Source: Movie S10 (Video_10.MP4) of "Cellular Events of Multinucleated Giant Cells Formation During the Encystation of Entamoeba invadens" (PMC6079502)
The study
The authors starve the reptilian parasite Entamoeba invadens (strain IP-1) in low-nutrient encystation medium at 25°C, where trophozoites turn into cysts. They use microscopy to study rare multinucleated giant cells (MGC) that also appear in these cultures.

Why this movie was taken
It is part of the description of MGC nuclei, showing a live early MGC from a 24-hour encystation culture. Single panel, greyscale transmitted-light view with bright white nuclear signal; the methods give Hoechst 33342 (DNA dye) as the live nuclear stain. For live imaging, cell aggregates were dispersed with galactose and the culture diluted. The caption does not identify the other cell in view, or say whether the cells were confined under a coverslip. Printed clock 00:00 to 02:57 min (apparently minutes:seconds, about 3 s per distinct frame). Scale bar 50 µm.

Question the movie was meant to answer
What do the nuclei of an early giant cell look like, and how are they arranged while the live cell is filmed?

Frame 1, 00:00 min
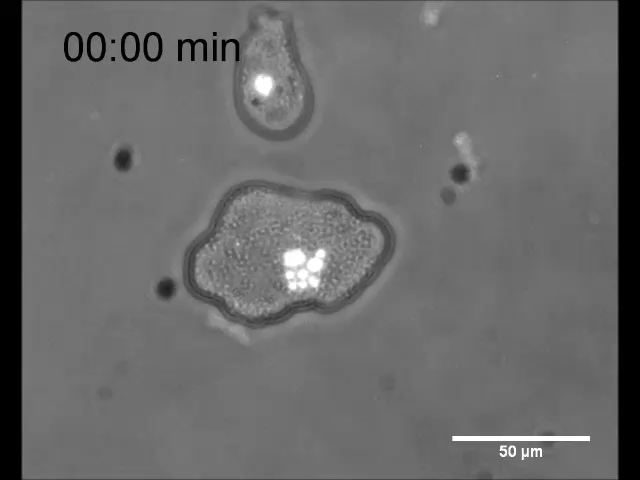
The large cell is an early multinucleated giant cell of *Entamoeba invadens*, already carrying many nuclei inside a single plasma membrane. Normally a trophozoite has one nucleus and crawls by actomyosin-driven cytoplasmic flow and blunt pseudopods. Starvation makes most trophozoites aggregate, round up, build a chitin wall and become cysts that typically mature to four nuclei. Giant cells are a rare alternative outcome, and could in principle arise by cell fusion, by nuclear division without cytokinesis, or both; a single time point cannot tell these apart.

Eight Hoechst-stained bodies are packed into a patch roughly 15 µm across, off-centre in a cell about 70–75 µm long, so the nuclei are gathered together rather than spread through the granular cytoplasm. They differ in size: six are about 3–4 µm wide, one is about 5–6 µm and the largest nearly 7 µm. The largest may be either a DNA-rich nucleus or several overlapping ones, since the signal is saturated, which also exaggerates widths. The lobed outline suggests a flexible, unwalled cell that can still move. The neighbouring pear-shaped cell shows one nuclear signal, about as wide as the giant cell's largest, and is probably a trophozoite, a useful comparison.

The film will test whether this cluster holds together, rearranges or disperses as the cytoplasm moves.

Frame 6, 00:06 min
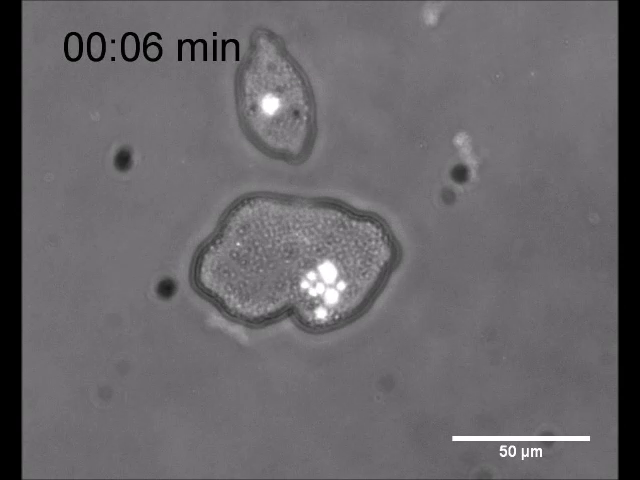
The giant cell has begun pushing cytoplasm into a blunt new lobe, and its nuclei are going with it. Over the first 3 s the cluster shifts only a few micrometres; over the next 3 s the lobe bulges roughly 9 µm, a one-sided cleft forms beside it, and the nuclei move about 8–10 µm toward it (around 3 µm/s). The opposite margin draws inward, fitting pressure-driven flow from actomyosin contraction of the cortex, although neither actin nor myosin is labelled. The cleft looks like the lobe's edge rather than a division furrow.

The cluster loosens, with gaps opening between nuclei and one leading into the lobe. The nuclei are therefore not rigidly joined, though they stay grouped. All eight bodies remain distinguishable, with no sign of division at this speed.

The neighbouring cell advances about 8 µm toward the giant cell, carrying its single nucleus, which supports calling it a trophozoite. They do not touch, so this is not evidence of attraction or fusion.

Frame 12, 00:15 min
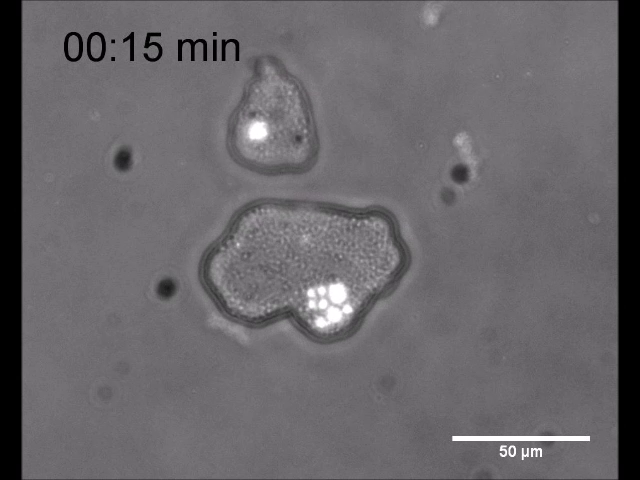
The giant cell is still streaming toward its nuclear lobe, but more slowly, so the nuclei pile up there. The lobe tip gains only about 3 µm in 9 s, and the leading nucleus moves about as little while the largest body behind it travels nearly 9 µm. The gap between them closes, as expected if cytoplasm carries loosely held nuclei until the lobe end stops them. The same eight or so bodies persist with small changes in position; none visibly divides or fuses.

A second protrusion opens at the end nearest the lobe. By 00:09 it has a clear, granule-free cap, which granular cytoplasm fills by 00:15 as a neighbouring shoulder swells. This fits a bleb-like pseudopod, in which membrane probably separates from its cortex and fluid enters first. No nuclei enter it, so protrusion does not require nuclei nearby.

The neighbouring trophozoite broadens its front and pulls in its tapered rear, probably a uroid, by about 10 µm; its nucleus flows forward. The cells remain apart.

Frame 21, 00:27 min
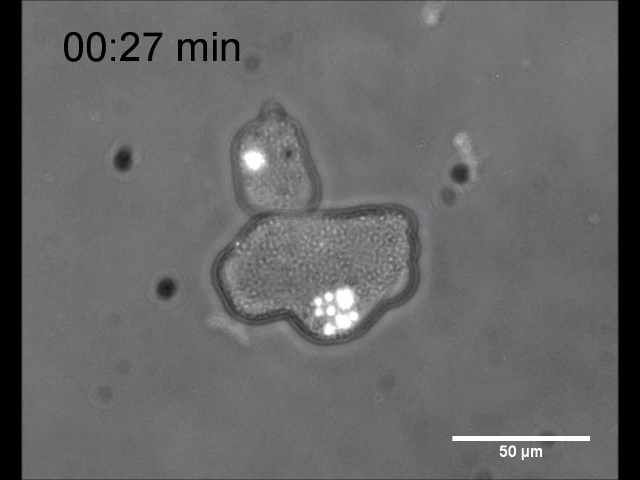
The trophozoite crawls into contact with the giant cell, but there is no sign yet that the two have fused. Its broad front narrows by 00:18 into a pseudopod with a clear, granule-poor cap, which meets the giant cell's margin by 00:21 and then widens along it as granules fill in behind. Front and rear both advance about 15 µm while the nucleus moves about 11 µm, so the whole cell translocates. At 00:27 a faint boundary still separates the cytoplasms, and neither granules nor the nucleus visibly cross. Its outline fades where the cell edges meet, so fading alone is not evidence of membrane loss. Contact could reflect adhesion, attraction or chance.

The giant cell shifts its cytoplasm sideways: one end retracts about 4 µm as the other extends similarly, with a second clear-edged bulge appearing there by 00:24. Its eight or so nuclear bodies drift only about 3 µm and keep their arrangement, now probably held at the lobe's end, outside the main flow.

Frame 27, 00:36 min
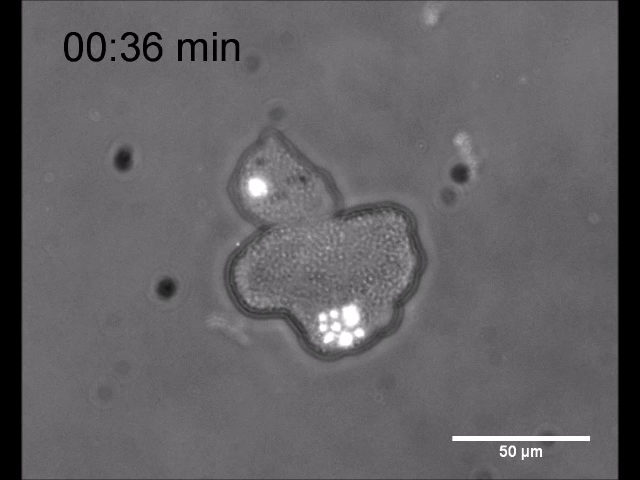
The giant cell restarts its nuclear lobe as a leading edge, and the nuclei follow. At 00:30 a clear, granule-poor bulge opens on one flank of the lobe, advancing the margin about 3 µm while the nuclei barely move. Granules then fill it, and most nuclei travel 6-7 µm by 00:36. This fits membrane bulging first, with pressure-driven cytoplasm following. The lowest nucleus moves only about 3 µm, so the group packs slightly closer, but the same eight or so bodies keep their neighbours. My earlier idea that they were parked outside the flow therefore holds only while the lobe was quiet; they are still mobile cargo, perhaps loosely tethered.

The trophozoite keeps its broad front against the giant cell while sliding about 8 µm along it. Its rear draws in about 9 µm and its nucleus advances about 10 µm. The nucleus stays on its own side and a faint boundary remains, so this looks like adhesion or crawling contact rather than demonstrated fusion.

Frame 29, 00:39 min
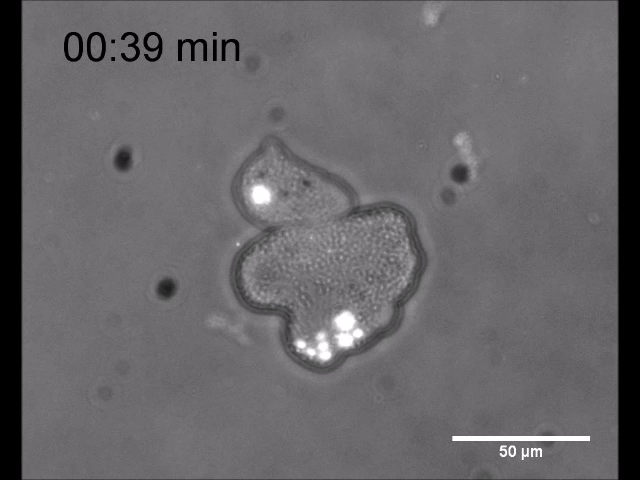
The giant cell's nuclear lobe surges toward one side, and the stream splits the nuclear cluster. The lobe's flank beside the cleft swells outward about 7 µm in 3 s while the nearby body end draws in about 3 µm, and granules line up in streaks through the lobe's neck, as expected for fast pressure-driven flow. Five smaller nuclei are swept about 6–13 µm into the new bulge. The largest body moves only 2–3 µm, and the two beside it, near the quieter flank, barely move.

All eight bodies persist, so this is dispersal rather than nuclear division. It corrects my suggestion that the group might be loosely tethered as a whole: any links must stretch or break easily. Position in the flow probably decides which nuclei move, though size or local anchoring could contribute.

The trophozoite extends its contact about 6 µm along the giant cell, its nucleus moving 3 µm but staying on its own side; fusion remains undemonstrated.

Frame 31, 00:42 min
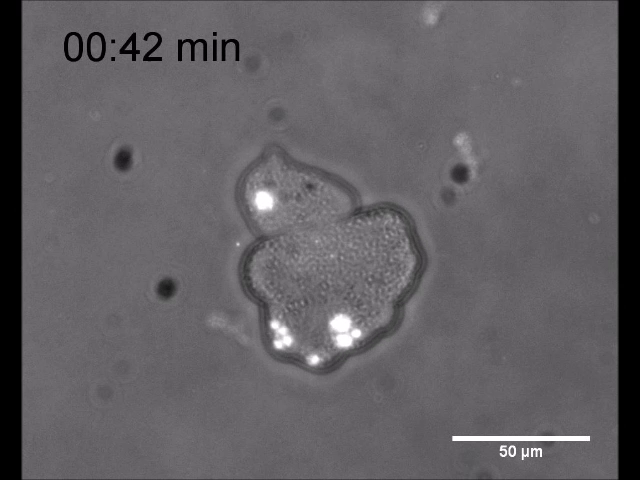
The giant cell keeps surging sideways, and its stream now parts the nuclei into three groups. The lobe's flank advances another 7 µm or so while the overhanging body end draws in about 3 µm, nearly flattening the cleft between them. This confirms that the cleft was a fold beside a pseudopod, not a division furrow.

Four small nuclei ride roughly 12–14 µm into the new bulge, over 4 µm/s, and press together against its margin. A fifth shifts only about 4 µm and stays alone at the old lobe tip; the largest body and its two companions barely move. All eight bodies remain, so the widening gaps reflect transport. The nuclei left near the quieter margin support flow position as the main sorting factor, and the lone small one makes size alone a poor explanation, although local anchoring remains possible.

The trophozoite's rear draws in about 3 µm while its contact stays broad. Its nucleus remains on its own side, with no visible exchange of contents.

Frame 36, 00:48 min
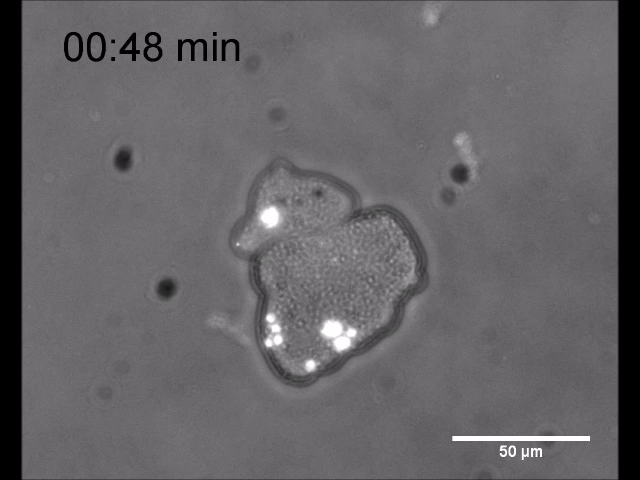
The giant cell opens a new outlet between its separated nuclei, and cytoplasm fills it without drawing any group to the tip. By 00:45 the margin between the four small nuclei and the lone one swells about 7 µm while the body's opposite shoulder draws in, fitting the same pressure-driven flow. The surge then nearly stops. Nuclei shift only about 2–4 µm and almost halt after 00:45; the largest moves as far as the small ones, so it is not fixed in place. All eight bodies keep their three-group layout, showing that dispersal can outlast the flow that caused it, at least briefly.

The trophozoite mostly responds later: by 00:48 it has pushed a pseudopod about 8 µm along the giant cell's withdrawn shoulder. Its rear and nucleus each advance about 6 µm. The pseudopod now overlies a stationary bright speck, so this need not be phagocytosis. The faint boundary remains and the trophozoite's nucleus and dark inclusions stay inside, so contact is still not demonstrated fusion.

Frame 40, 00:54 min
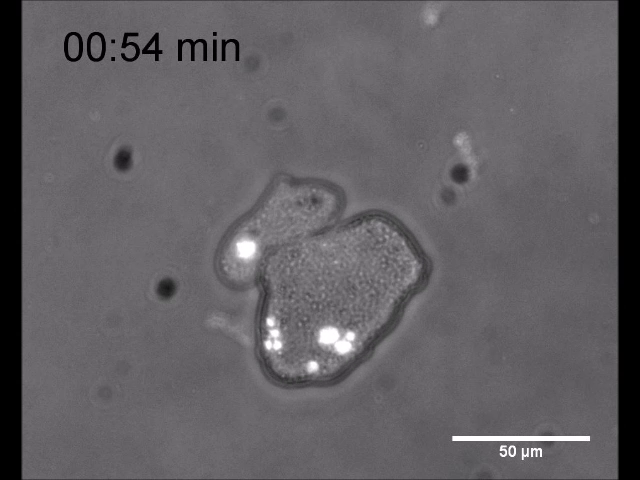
The trophozoite turns its pseudopod into the main route of advance and peels away from the giant cell behind it. Its nucleus streams about 14 µm into the new front (over 2 µm/s), while the dark inclusions near its trailing end move only about 3 µm, so endoplasm is flowing through the cell faster than the rear retracts. Mostly after 00:51, a cleft opens along about 13 µm of the former contact, exposing two separate cell edges. At least that stretch was reversible adhesion, not fusion; the remaining contact is still faint. The bright speck stays still at 00:51 and is then hidden by the nucleus, so uptake remains unsupported.

The giant cell sends out a smaller bulge between its lone nucleus and the largest group. The bulge is clear at 00:51 and granule-filled by 00:54, repeating the bleb-like sequence. The eight nuclear bodies shift no more than about 2–3 µm and keep their three groups: this weaker flow neither reunites nor further scatters them.

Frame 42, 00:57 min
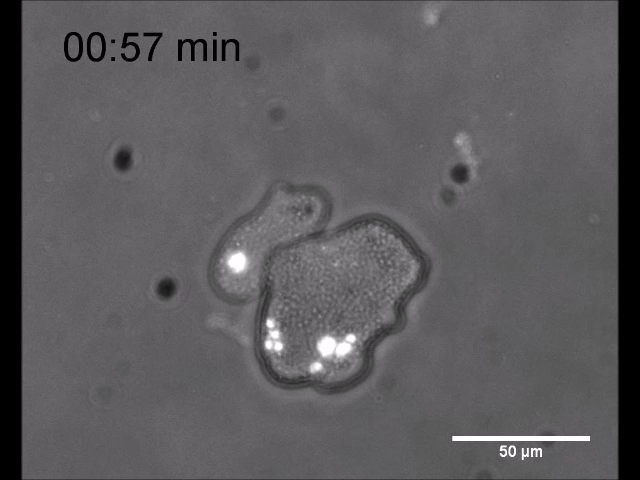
The giant cell breaks one smooth flank into two pseudopods, and the larger one begins to bring separated nuclei back together. Beside the largest nuclear group the margin swells by roughly 5 µm; granules already fill much of this bulge, while a smaller bulge farther along the flank is still clear. The margin between them lags or dips slightly inward, fitting cortex that yields at separate weak points under shared internal pressure.

The largest nuclear body moves about 4 µm toward the lone nucleus, which drifts nearly 2 µm to meet it, narrowing their spacing from about 12 to 8 µm. The largest body's two companions shift only about 1 µm although they lie nearer the bulge, so flow position alone does not explain nuclear movement; uneven flow or local drag near the cortex may contribute. The distant four barely move, and all eight bodies persist.

The trophozoite advances its front, nucleus and rear by about 5–6 µm each, so its rear has caught up with its endoplasmic flow. A distinct boundary now runs along most of the upper contact, further weakening the case for fusion.

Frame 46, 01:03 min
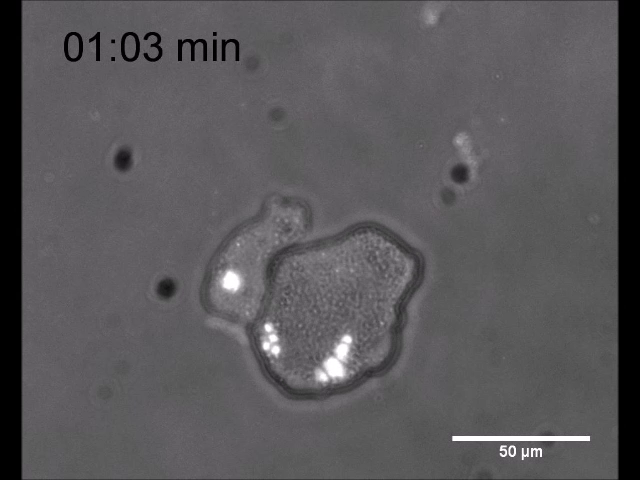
The giant cell merges its two nearby pseudopods into one broad front, and its flow carries the largest nuclear body back to the lone nucleus. By 01:00 the notch between those bulges has filled. The largest body moves about 4 µm in each 3 s step: first closing on the stationary lone nucleus, then travelling with it as the front advances. All eight bodies remain distinguishable, so three groups become two by regrouping, not nuclear fusion.

Mostly after 01:00, the lagging flank beside this front swells about 8 µm, starting granule-poor. The two companions beside it still move under 2 µm, so local drag or patchy flow stays plausible. The four distant nuclei also barely shift. The opposite body end draws in about 3 µm, fitting cytoplasm displaced forward by cortical contraction.

The trophozoite glides about 6–7 µm along the giant cell, front, nucleus and rear together, while its rear peels free. A boundary persists and its nucleus stays inside: crawling contact, not fusion.

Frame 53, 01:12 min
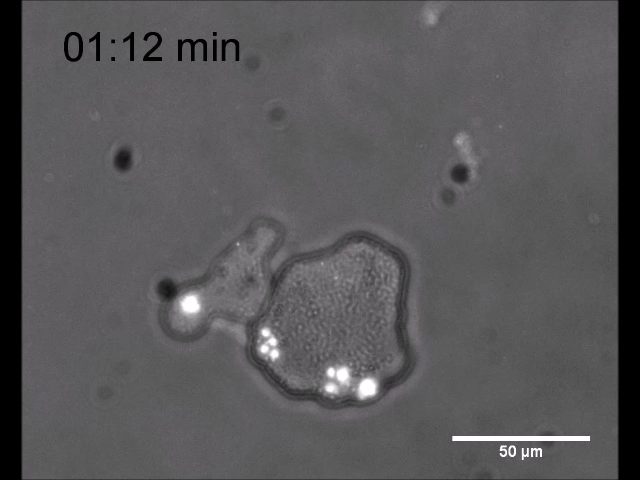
The giant cell's next surge exchanges nuclear neighbours. Until 01:09 its nuclei mostly creep while the far shoulder draws in. By 01:12 the lagging flank swells into a broad, partly granule-poor bulge, and the largest body is swept about 12 µm toward it (around 4 µm/s). Its two long-standing companions instead move about 7 and 11 µm toward the front, joining the previously lone nucleus. They had been slow, not permanently anchored, so any drag must be temporary or the flow patchy. The distant four hardly move; eight bodies remain, with no visible division or nuclear fusion.

The trophozoite turns away from the giant cell. After 01:06 a new, pale pseudopod extends about 11 µm from its outer side, and its nucleus then streams in, moving about 15 µm by 01:12. Dark inclusions leave the shrinking rear, suggesting that rear contraction drives endoplasm forward. The upper contact opens further but a short contact persists, so separation is advancing though incomplete.

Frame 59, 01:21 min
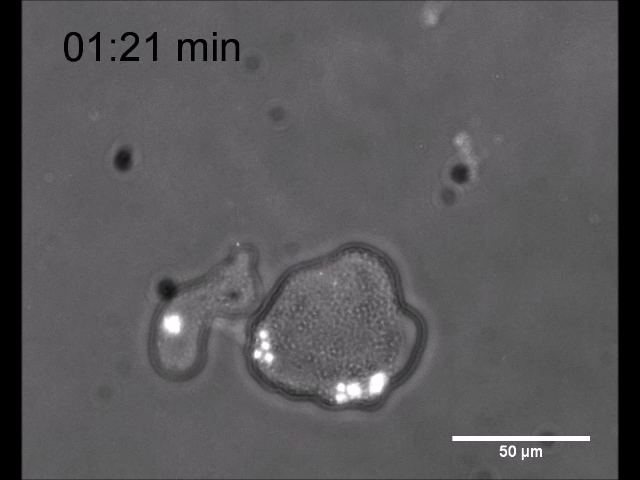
The giant cell forces out one more bulge, but this one stalls. By 01:15 its flank has swollen about 7 µm, leaving a clear crescent bounded inside by a faint arc, and then barely advances. Granules have still not filled it by 01:21, unlike earlier bulges. The arc may be old cortex left behind when the membrane detached, keeping granules and nuclei back. The largest nuclear body moves about 4 µm and stops short of the crescent; its neighbours move 5–7 µm and press against the margin. That body now looks elongated, changing too fast for mitosis, so overlapping nuclei or deformation are likelier. The distant four drift only about 1–4 µm.

The trophozoite commits to its new direction: its pseudopod lengthens about 15 µm, its nucleus follows by 10 µm, and its rear draws in by 12 µm. Contact shrinks to a narrow region, with no visible exchange of contents. The stationary bright speck ends at the retreating edge, further arguing against uptake.

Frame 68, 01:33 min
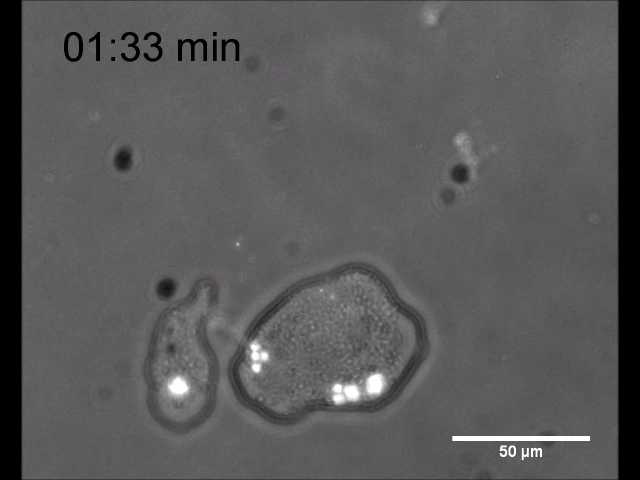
The trophozoite frees its main body from the giant cell without fusing. Between 01:21 and 01:24 a gap opens where the broad contact had been. The trophozoite then becomes a single-fronted crawler: its front advances about 19 µm, its nucleus streams about 22 µm (roughly 2 µm/s), and dark inclusions follow out of the narrowing rear, as expected if rear contraction drives endoplasm forward. A faint pale strand seems to span the gap, but it has lain at this spot beside the giant cell since the film began, before the cells touched. It is therefore stationary material that the trophozoite slid past, not a tether or cytoplasmic bridge made by their contact. The bright speck, equally fixed, remains outside, so it was not taken up.

The giant cell changes outlet. Its far shoulder draws in about 7 µm while, mainly after 01:27, a granule-poor bulge opens beside the four-nucleus group and spreads about 11 µm outward between the two groups. Those four shift about 5 µm and rearrange slightly, but do not enter it; the other group barely moves. All eight bodies persist, so shared pressure again moves cytoplasm without carrying every nucleus.

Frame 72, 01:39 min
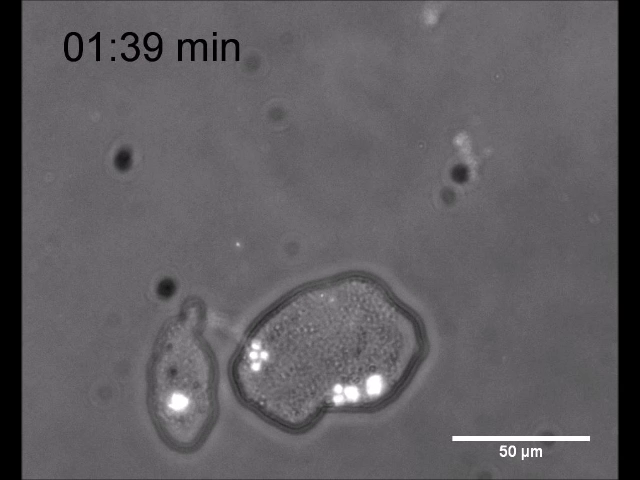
The giant cell's newest pseudopod passes from bleb to cytoplasm-filled lobe without recruiting nuclei. Its tip gains about 5 µm, mostly by 01:36, while the opposite shoulder draws in about 3 µm and granules fill the previously pale bulge, as expected for contraction driving cytoplasm toward a yielding margin. A notch sharpens between the lobe and the larger-nuclei group, yet both groups stay within about 1 µm of where they were, though the bulge opens between them. They lie against the margin, so the main flow probably passes them by; local drag near the cortex remains possible. All eight bodies persist. The older, stalled crescent still lacks granules, supporting a lasting barrier there.

The trophozoite crawls on but slows: its front advances about 7 µm and its nucleus 6 µm, over half of each by 01:36. Its rear draws in about 8 µm into a knobbed, probable uroid. The body slides past the stationary pale strand, which now lies beside the rear without being pulled along, so nothing visible links the two cells.

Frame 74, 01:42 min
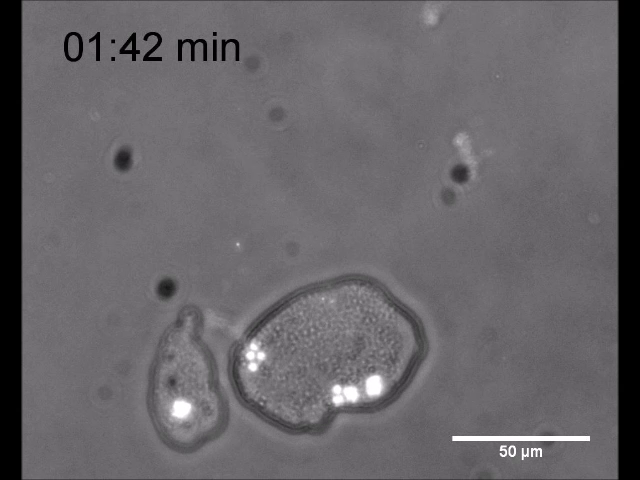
The trophozoite stops advancing at its tip and begins to bulge from the flank facing the giant cell. This flank swells about 4 µm near the front while the tip barely moves. The rear knob draws in a similar distance and the nucleus still flows about 3 µm forward, so rear contraction is probably still driving endoplasm, which now yields sideways. The bulge narrows the gap but does not cross it, too little to call attraction.

The giant cell's recent lobe likewise stops lengthening and widens about 4 µm into the notch beside the larger-nuclei group. The margin near the four-nucleus group bends slightly where the stationary strand crosses its edge; this may be a small new bulge, and nothing shows the strand pulling on it. All eight nuclear bodies shift about 1 µm or less, so both groups remain outside the main flow, and the older crescent still lacks granules.

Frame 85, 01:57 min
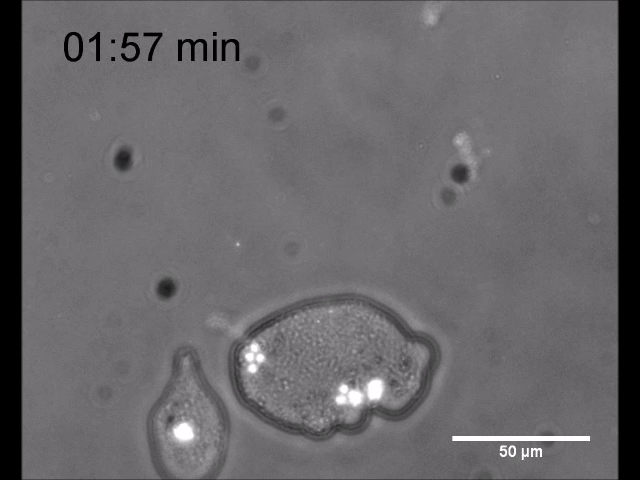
The giant cell redirects its cytoplasm toward the end beyond its larger nuclear group. The opposite shoulder draws in about 7 µm. From 01:48 the margin beside the largest nucleus swells, leaving a thin bright arc near its former line at 01:48–01:51; by 01:54 the arc has faded and coarse granules fill the space, including the area of the stalled crescent. This fits membrane lifting off and old cortex then breaking down, so the barrier I called lasting was probably dismantled or remodelled. Between 01:54 and 01:57 a pale, granule-poor bulge pops out about 5 µm at the cell's end, and small bulges form along the flank. The larger-nuclei group drifts only 1–2 µm and the four-nucleus group barely moves; all eight bodies persist. Shape change and nuclear transport thus remain uncoupled.

The trophozoite absorbs its side bulge into one broad front by 01:48 and crawls on, its front leaving view. Its rear advances about 14 µm and its nucleus 8 µm, while dark inclusions catch up with the nucleus. It leaves the stationary pale strand behind against the giant cell, with clear space between the two cells.

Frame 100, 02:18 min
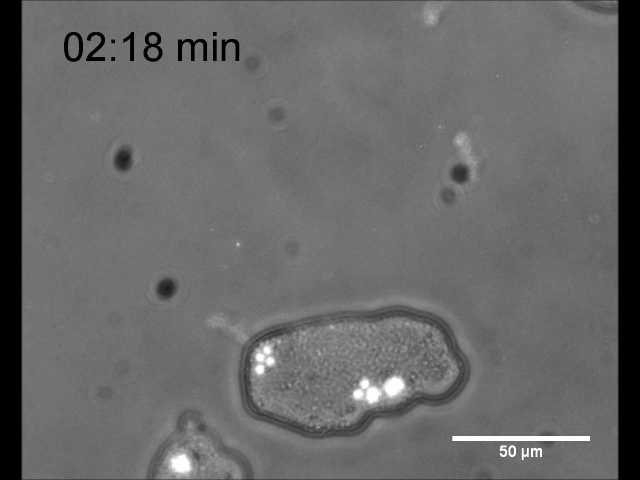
The giant cell now builds a single leading end from successive blebs, and its nuclei begin to travel with the whole cell. The new bulge sharpens to a point by 02:03. A rounded, granule-poor bulge replaces it beside that point at 02:06 and largely fills by 02:09, then a smaller one pops out at 02:12. They blend into a front about 11 µm further on, while one broad flank draws in up to about 7 µm.

Mostly after 02:03, the rear margin advances about 4 µm, the four-nucleus group about 4 µm, and the other group about 7 µm. The uncoupling I described was therefore temporary: slow translocation carries both nuclear groups almost intact. All eight bodies persist. The withdrawing rear uncovers more of the stationary pale strand, which neither moves nor stretches, so it does not act as a retraction fibre.

The trophozoite's rear draws in about 23 µm and its nucleus moves about 12 µm. A shoulder bulges from its flank by 02:15, but it remains separate.

